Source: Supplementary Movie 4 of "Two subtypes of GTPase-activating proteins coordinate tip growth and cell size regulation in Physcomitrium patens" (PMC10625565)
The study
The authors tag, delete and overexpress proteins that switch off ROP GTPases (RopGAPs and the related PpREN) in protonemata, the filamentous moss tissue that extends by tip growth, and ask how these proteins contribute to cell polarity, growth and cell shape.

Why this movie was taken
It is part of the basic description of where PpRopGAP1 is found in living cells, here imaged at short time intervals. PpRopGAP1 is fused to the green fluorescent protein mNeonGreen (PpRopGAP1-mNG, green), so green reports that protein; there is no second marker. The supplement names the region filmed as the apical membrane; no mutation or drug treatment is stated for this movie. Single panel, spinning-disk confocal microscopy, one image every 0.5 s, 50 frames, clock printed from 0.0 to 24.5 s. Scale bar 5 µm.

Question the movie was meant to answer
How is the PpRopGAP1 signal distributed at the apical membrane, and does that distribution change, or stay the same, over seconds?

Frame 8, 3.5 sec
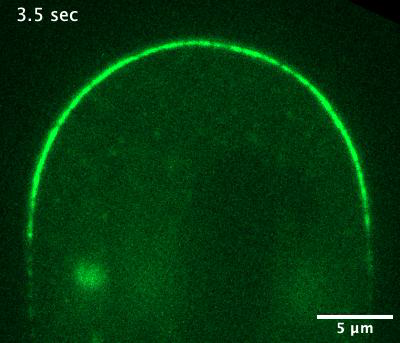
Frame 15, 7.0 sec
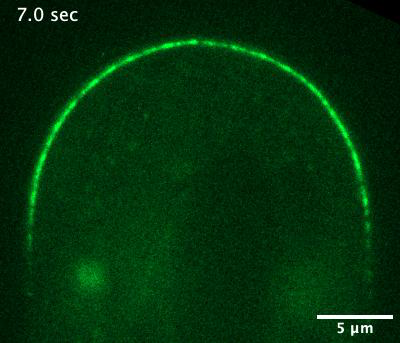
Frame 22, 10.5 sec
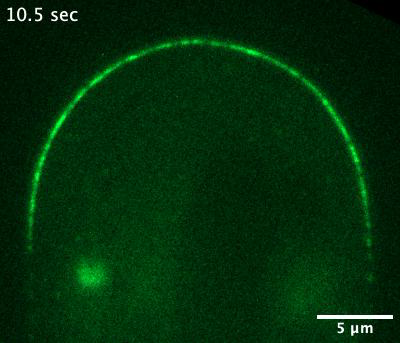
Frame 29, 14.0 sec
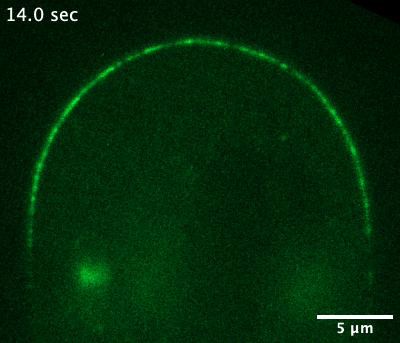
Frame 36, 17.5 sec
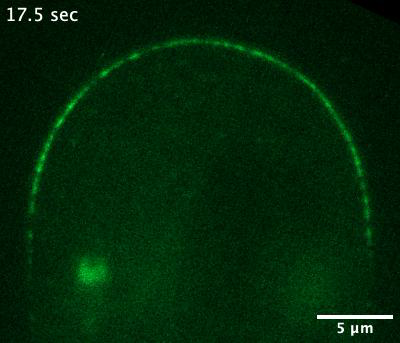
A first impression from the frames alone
PpRopGAP1 patches and gaps slide along the membrane in both directions inside a stationary cap. The frames show single bright and thin sites changing position in small steps. One compact patch moves toward the pole from 12.0 to 14.5 s at about 0.5 µm/s, and another moves down a shoulder, away from the pole, from 21.0 to about 23 s at 0.3 to 0.4 µm/s. The dome shifts less than 0.2 µm over the whole movie. A cap that looks static over micrometres is therefore rearranged within seconds. The opposite directions argue against one bulk membrane flow from pole to flank. Whether patches diffuse as clusters or are linked to moving cortical structures is inference; patch blinking or axial movement of the membrane could add apparent displacement.

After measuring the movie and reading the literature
Protein patches drift sideways along moss tip membrane
In the one moss cell filmed, small patches of a growth-control protein wander in both directions along the tip membrane within seconds, as the authors of the movie already report and measure.

What cannot be tested comes first. This is one cell with no uniform membrane marker, no faster imaging and no cytoskeletal drug, and none of the three other movies opened is fast enough to repeat it. The cause of the movement is therefore inferred.

PpRopGAP1, a protein that switches off ROP GTPases, coats the moss tip as a cap that looks fixed. The first reader saw its bright and thin sites sliding in both directions within seconds. That is correct. On a kymograph along the membrane, streaks of both slopes are visible, and both named patches are there: one runs to the pole at about 0.4 µm/s, the other moves 0.9 µm down the right shoulder in 2 s, then steps slightly back. The dome shifts at most 0.15 µm, smoothly.

Could patches merely blink at fixed places? Simulations put through the same analysis answer this. Fixed or relocating sites keep the correlation peak narrow (at most 0.083 µm²), while the real one widens to 0.19 µm² in 2 s. Four of 28 real tracks moved at least 0.78 µm in 2 s; fixed or relocating sites gave 0-2, diffusing patches 1-5. The reader's straight runs are thus about what random wandering gives. The same simulations remove two weaker arguments: long tracks and a rising mean squared displacement also arise without movement.

Diffusion near 0.03-0.05 µm²/s with turnover fits best, but not perfectly. Real displacement at 3 s (0.145 µm²) is less than free diffusion predicts (0.22), so some confinement is possible. Transport of all patches at 0.4 µm/s is excluded; a transported minority is not. Bright tracks split 15 outward to 14 inward, which speaks against one strong bulk flow. Gaps split 16 to 7 (p=0.09), and the right shoulder shows an outward bias confined to the second half; I do not claim a flow.

The source paper reports the phenomenon. The movie is captioned 'Lateral movement of PpRopGAP1-mNG', the text says the proteins are in mobile particles that 'rapidly diffuse', Fig. 2a arrows moving particles on kymographs, and Fig. 9g plots 88 wild-type particles from 5 cells, median near 0.35 µm/s, close to the reader's speeds. Other plant membrane proteins have similar diffusion rates (PMC6601011). Figs 1 and 10 and the supplementary legends add nothing on this point.

What is left as new is technical: displacement analysis, a direction count and a test against blinking, in one cell. The finding is sound but is what the movie was made to show, so it scores low.

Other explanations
1. Blinking or appearances at fixed sites. For: tracker MSD rises under blinking too; only two frames per second. Against: sigma² stays at or below 0.083, static share of variance is 0.34-0.41 against 0.17, long runs 0-2 against 4. 0.05 as main cause; some turnover is likely.
2. Drift, focus or membrane wobble. For: no marker; 0.15 µm shift. Against: radial jitter below 0.01 µm, r=0.06, opposite directions. 0.03.
3. Transport along cortical structures. For: some tracks keep direction for 2 s. Against all patches moving at 0.4 µm/s: simulated MSD 1.10 µm² at 3 s and 15-25 long runs, real 0.145 and 4. A 20% transported minority gives 1-6 runs and similar early statistics, so it is not excluded, though its 3 s MSD (0.28) is above the data. 0.10.
4. Outward bulk flow added to diffusion. For: right shoulder +0.10 µm/s at 1 s lag (95% 0.01-0.18), gaps 16 of 23 outward; summed sides beat 60 of 60 null runs at 1.5 s lag. Against: left shoulder spans zero at 0.5 and 1 s lag (marginally outward at 1.5 s), 10 of 60 null runs equal it at 1 s, right-side bias only in the second half, gap count p=0.09, bright tracks even. 0.08.
5. Noise: excluded by off-membrane and shuffled controls.

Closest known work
Nearest: PMC10625565 (source; passages and Figs 1, 2, 9, 10 opened): same observation with velocities. Left as new: only a displacement analysis, a D estimate, a direction count and a test against blinking, in one cell.
PMC6601011 (opened): tracked Arabidopsis membrane proteins, D 0.005-0.063 µm²/s, constrained diffusion; same range, other proteins and tissue.
PMC8133555 (opened by keyword): review of ROP membrane domains; background.
PMC6473103 (opened by keyword): tagged PpROP1 and PpROP-GEF4 in moss tips; no match for particle, cluster, punct or mobil.
PMC12019552 (not opened): ROP6 nanodomains.

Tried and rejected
Outward flow: signed correlation, bootstrap, half-movie split, simulated null and sign test; not robust. Fixed-site blinking and relocation without movement: rejected on displacement. Track length and MSD linearity dropped as evidence of movement, because static or blinking simulations also give long tracks or rising MSD. Membrane wobble: rejected. Lags above 3 s too noisy. Frames 1-16 excluded for saturation. The first simulation set was poorly matched in variance and width; a check is closer (variance 0.08 against 0.10 for the diffusing and relocating models, 0.18-0.20 for blinking) but still approximate, with an assumed optical section.

